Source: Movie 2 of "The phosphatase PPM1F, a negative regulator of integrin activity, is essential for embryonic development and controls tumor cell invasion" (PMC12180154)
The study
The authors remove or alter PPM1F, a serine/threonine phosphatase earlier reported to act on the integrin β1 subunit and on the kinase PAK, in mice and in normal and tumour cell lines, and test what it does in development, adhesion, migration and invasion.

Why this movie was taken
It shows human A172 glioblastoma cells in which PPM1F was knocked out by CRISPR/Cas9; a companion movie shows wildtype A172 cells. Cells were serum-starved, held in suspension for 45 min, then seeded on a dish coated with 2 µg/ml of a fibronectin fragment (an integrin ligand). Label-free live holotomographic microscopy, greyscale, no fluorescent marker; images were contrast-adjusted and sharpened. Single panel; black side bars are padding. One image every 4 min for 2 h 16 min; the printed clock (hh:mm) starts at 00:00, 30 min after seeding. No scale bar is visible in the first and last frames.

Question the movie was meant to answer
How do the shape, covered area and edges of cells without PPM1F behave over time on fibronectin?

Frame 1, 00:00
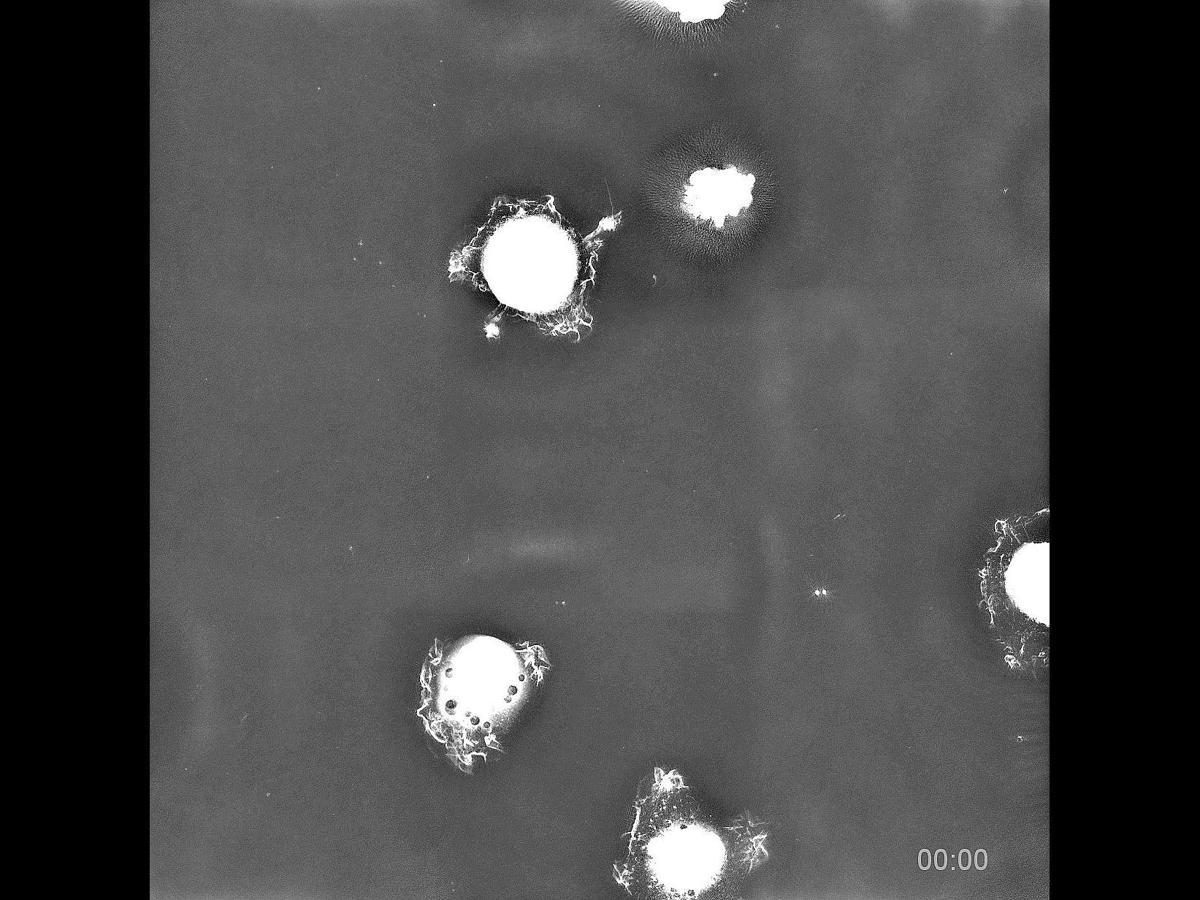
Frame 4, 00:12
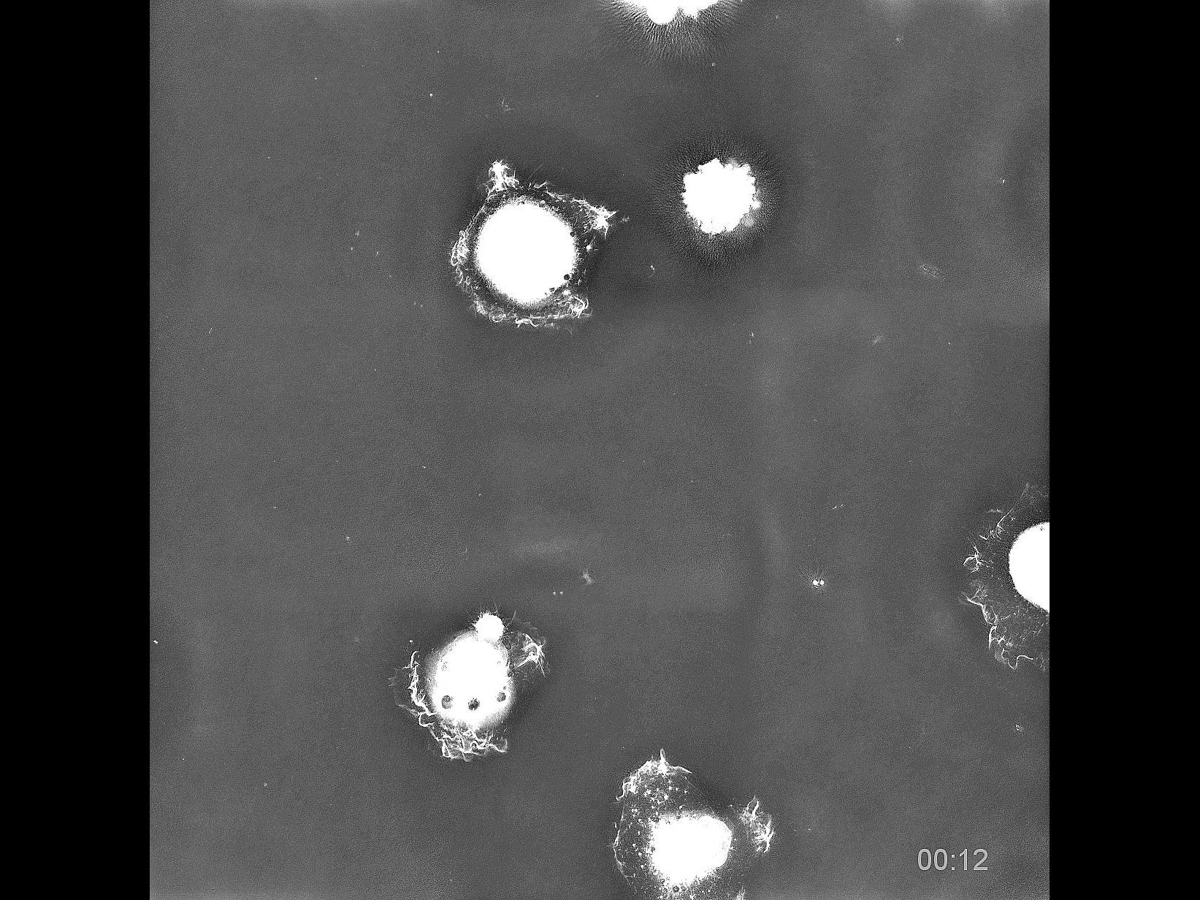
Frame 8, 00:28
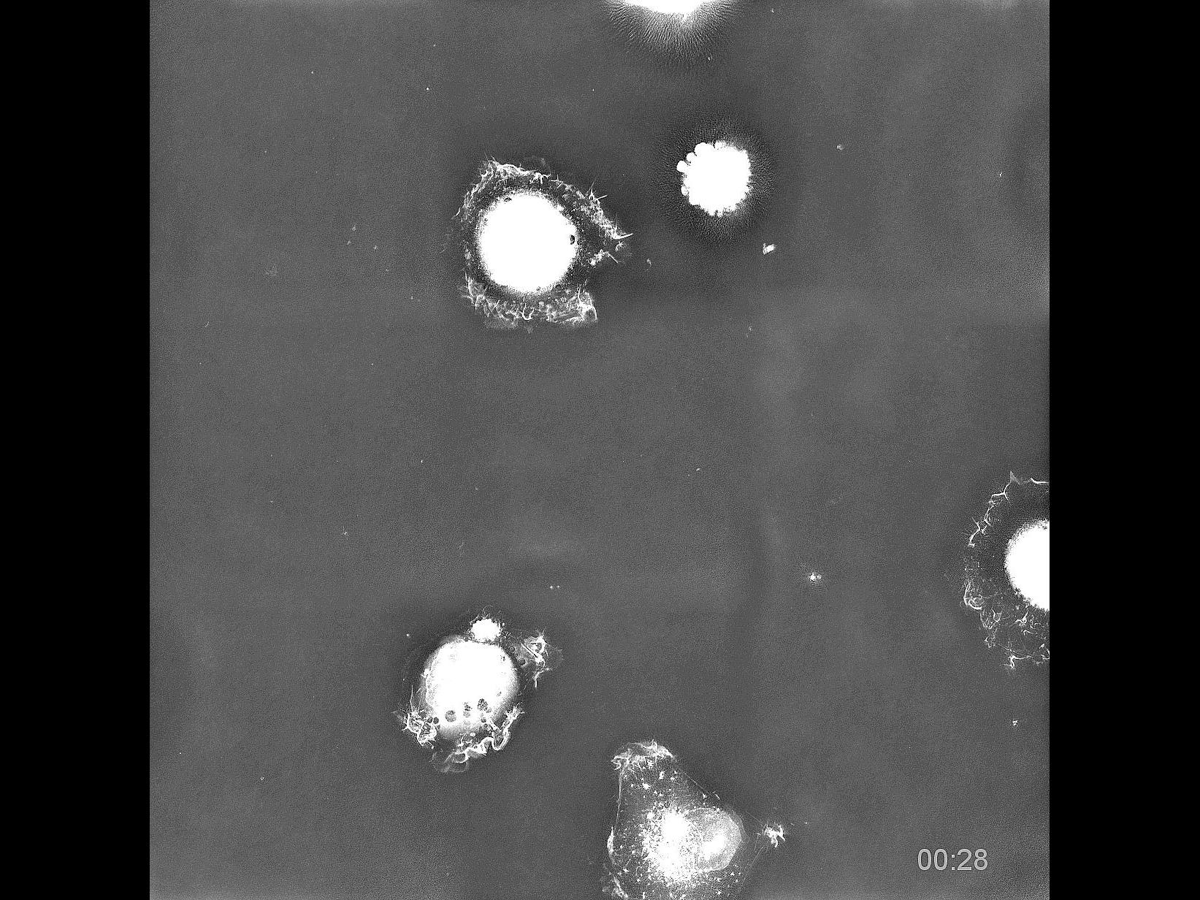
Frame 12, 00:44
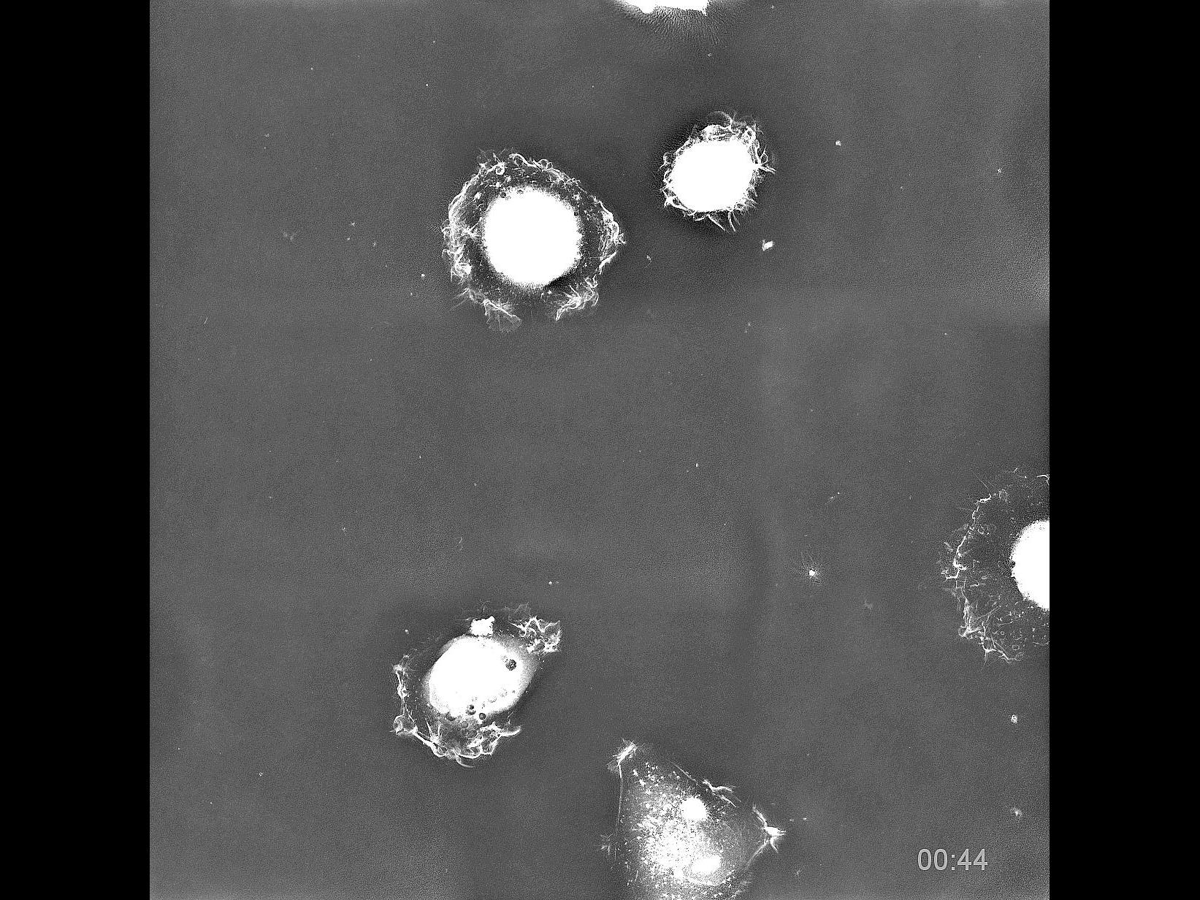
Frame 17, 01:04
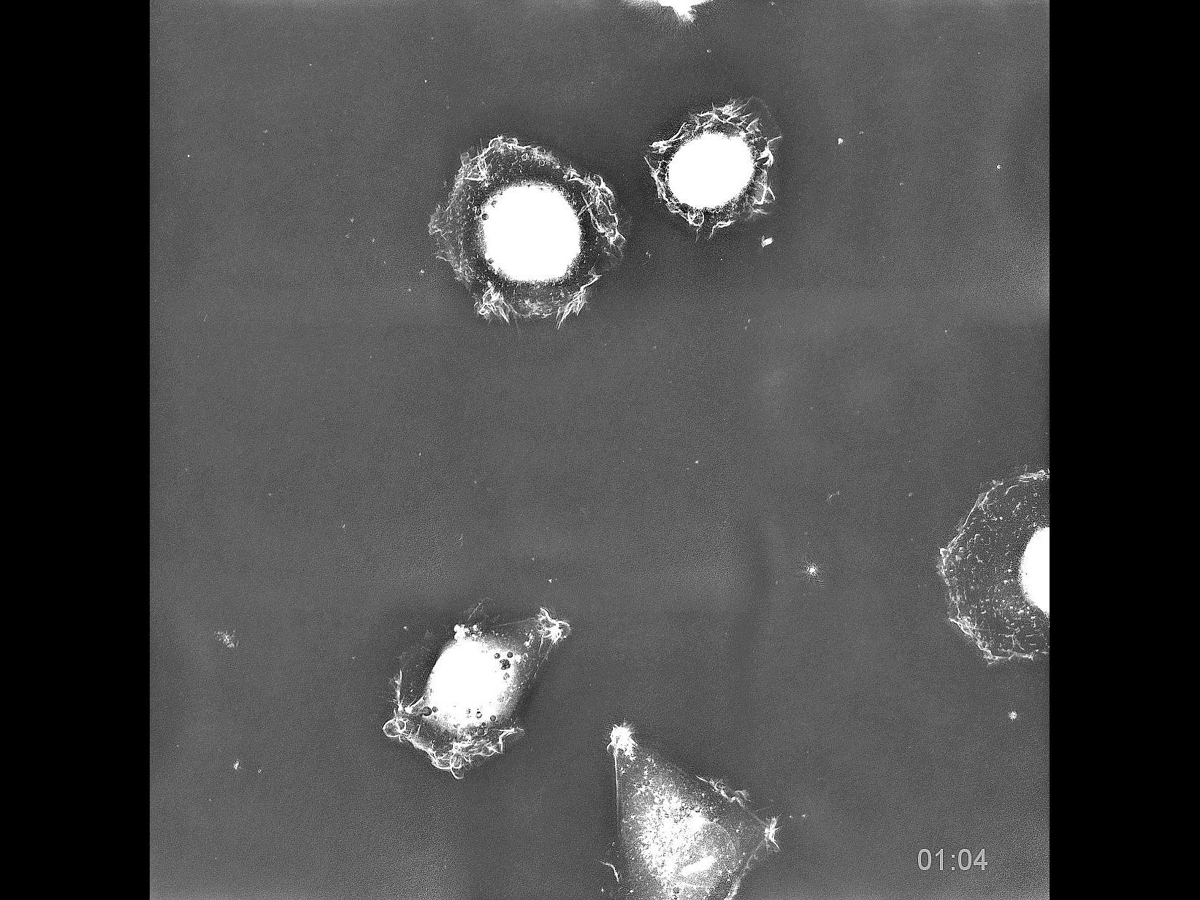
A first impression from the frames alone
The body compacts briefly at the moment blebbing gives way to adhesive spreading. At 00:32 the cell is lobed. At 00:36 the lobes are gone and the saturated body is smooth and clearly smaller than just before or after, while thin fan-like sheets and spikes stand around it. By 00:40 the body is larger and oval inside a ruffled rim. The notes record the switch but not this smaller-then-larger step. If real, a final whole-cortex contraction, or absorption of bleb membrane, may accompany the change from contraction-driven to Arp2/3-driven protrusion (inference). A change in height or focus could also shrink the saturated area.

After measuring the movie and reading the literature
No clear squeeze when blebbing gives way to spreading
In the one knockout cell seen to swap blebs for thin ruffling sheets, the apparent shrink-then-swell is the end of a slow earlier decline in its bright area followed by a jump that looks like a round cell settling into the imaged layer; true volume was not measured.

What cannot be tested comes first. The movie holds one cell, switching once, as clipped and sharpened images every four minutes. Its height and volume are not available, so any mechanism is inference.

The switch itself is seen in 1 of 1 cells. Between 00:32 and 00:36 the knockout cell beside the central one loses nearly all its lobes and throws out fans and spikes; by 00:40 it is an oval body inside a ruffled rim. The claim at issue is narrower: that the body compacts at that moment and then expands.

The pixels support half of it. The saturated area jumps 55% from 00:36 to 00:40, far more than any later step. But 00:36 is not clearly smaller than 00:32: the drop is 4, 5 or 13% depending on threshold, and 6% once lobes are removed. The cell's area had been falling since 00:16 while blebbing continued, and at 00:00 it was smaller still with no switch following.

Why does the area vary? A bright, speckled haze surrounds the body when the saturated patch is small and fades when it is large, as a rounded mass partly outside the displayed layer should look (inference). Across the nine blebbing frames area falls as speckle rises (Spearman -0.85; -0.80 to -0.97 measured outward from the body edge below and to the right). In the clear lower sector 00:36 lies within about one residual SD of that line, on either side. Results against this: narrow sectors and larger radii weaken the relation, fixed-ring fits put 00:36 0.4-1.4 SD low, and 00:40 tends to lie above the line, so the haze does not explain the whole jump. Neighbour and debris did not change, which argues against refocusing. The cell also stops wandering at about 00:28, as on attachment.

The best account is ordinary: a loosely held blebbing cell attaches, withdraws its blebs and settles, and its section near the substrate widens. A small real contraction stays possible (about 4-5%), and nothing links it to PPM1F.

No other cell tests it: wildtype cells are already spread, and the other blebbing knockout cell is cut off by the border.

The source paper shows ruffling and poor spreading, not this event (also 19, 30-35). The nearest known result is that plated stem cells stop blebbing and then attach and spread; bleb membrane is used up in spreading, and cells go from sphere to half-sphere before extending lamellipodia. Only the compaction would be new, and it is not supported.

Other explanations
1. Bleb retraction: lobes are pulled in, so the outline is smaller and smoother. For: -13% at the outer threshold but -4% at the inner one, lobes gone. Likely a contributor at f9-10 (60%); as the whole account 10%, because it explains neither the f5-9 decline nor the +55% jump.
2. Whole-cortex contraction or volume loss at the switch (first reader). For: f10 is the smallest frame after f1, and fixed-ring fits put it slightly low. Against: core changes only 6%, the decline began 20 min earlier with blebbing still on, f1 was smaller without a switch, edge-distance fits do not put f10 low in general. No volume or myosin data. About 5%.
3. Stage focus, contrast or stitching. Against: flat neighbour, sharp debris, stable background. For: a stitching seam lies near x 755-763, close to the cell's right edge. About 4%.
4. Rolling of a lobed body. For: large centroid steps to f8. Against at f9-11: 2.3 and 4.3 px steps. Probably contributes to the f1-7 swings, and could itself produce part of the speckle-area relation.

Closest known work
NEAREST: PMC6414319 (opened): freshly plated stem cells bleb, and when blebbing stops they attach and spread. Same switch, different cell type; the passages read do not mention a compaction step.
PMC3728925 (opened): spreading MDCK cells by AFM; blebs and folds are membrane reservoirs used up in spreading, and the cell goes from sphere to capped sphere. Tension drops first, which does not favour a contraction step.
PMC9090331 (opened): HeLa cells go from sphere to half-sphere in about 15 min, then extend lamellipodia; fast spreading costs some volume. It measured volume, which this movie cannot.
PMC4807848 (opened): rounded cells store excess surface in bleb-like protrusions.
PMC2581916 (abstract only): phases of spreading, with periodic contractions late.
LEFT AS NEW: only the claimed brief compaction, which is not supported here.

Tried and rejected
All-round fixed-annulus speckle fitted f10 but failed for f11 (predicted 2769, observed 3794), with ruffles contaminating later frames. Edge blur between two thresholds did not track area reliably (rho -0.60, p 0.09) and over-predicted f10 (3122 against 2443). Narrow-sector fixed rings were weak. Upper-sector edge-distance rings were weaker and contaminated by sheets from f10. The first debris control used a misplaced crop after frame 7 and was redone. Top-edge blebbing cell as second case: cut off, no switch in frames viewed. Wildtype bottom-edge object: cut off, leaves. A search for holotomography axial artefacts found no usable paper.

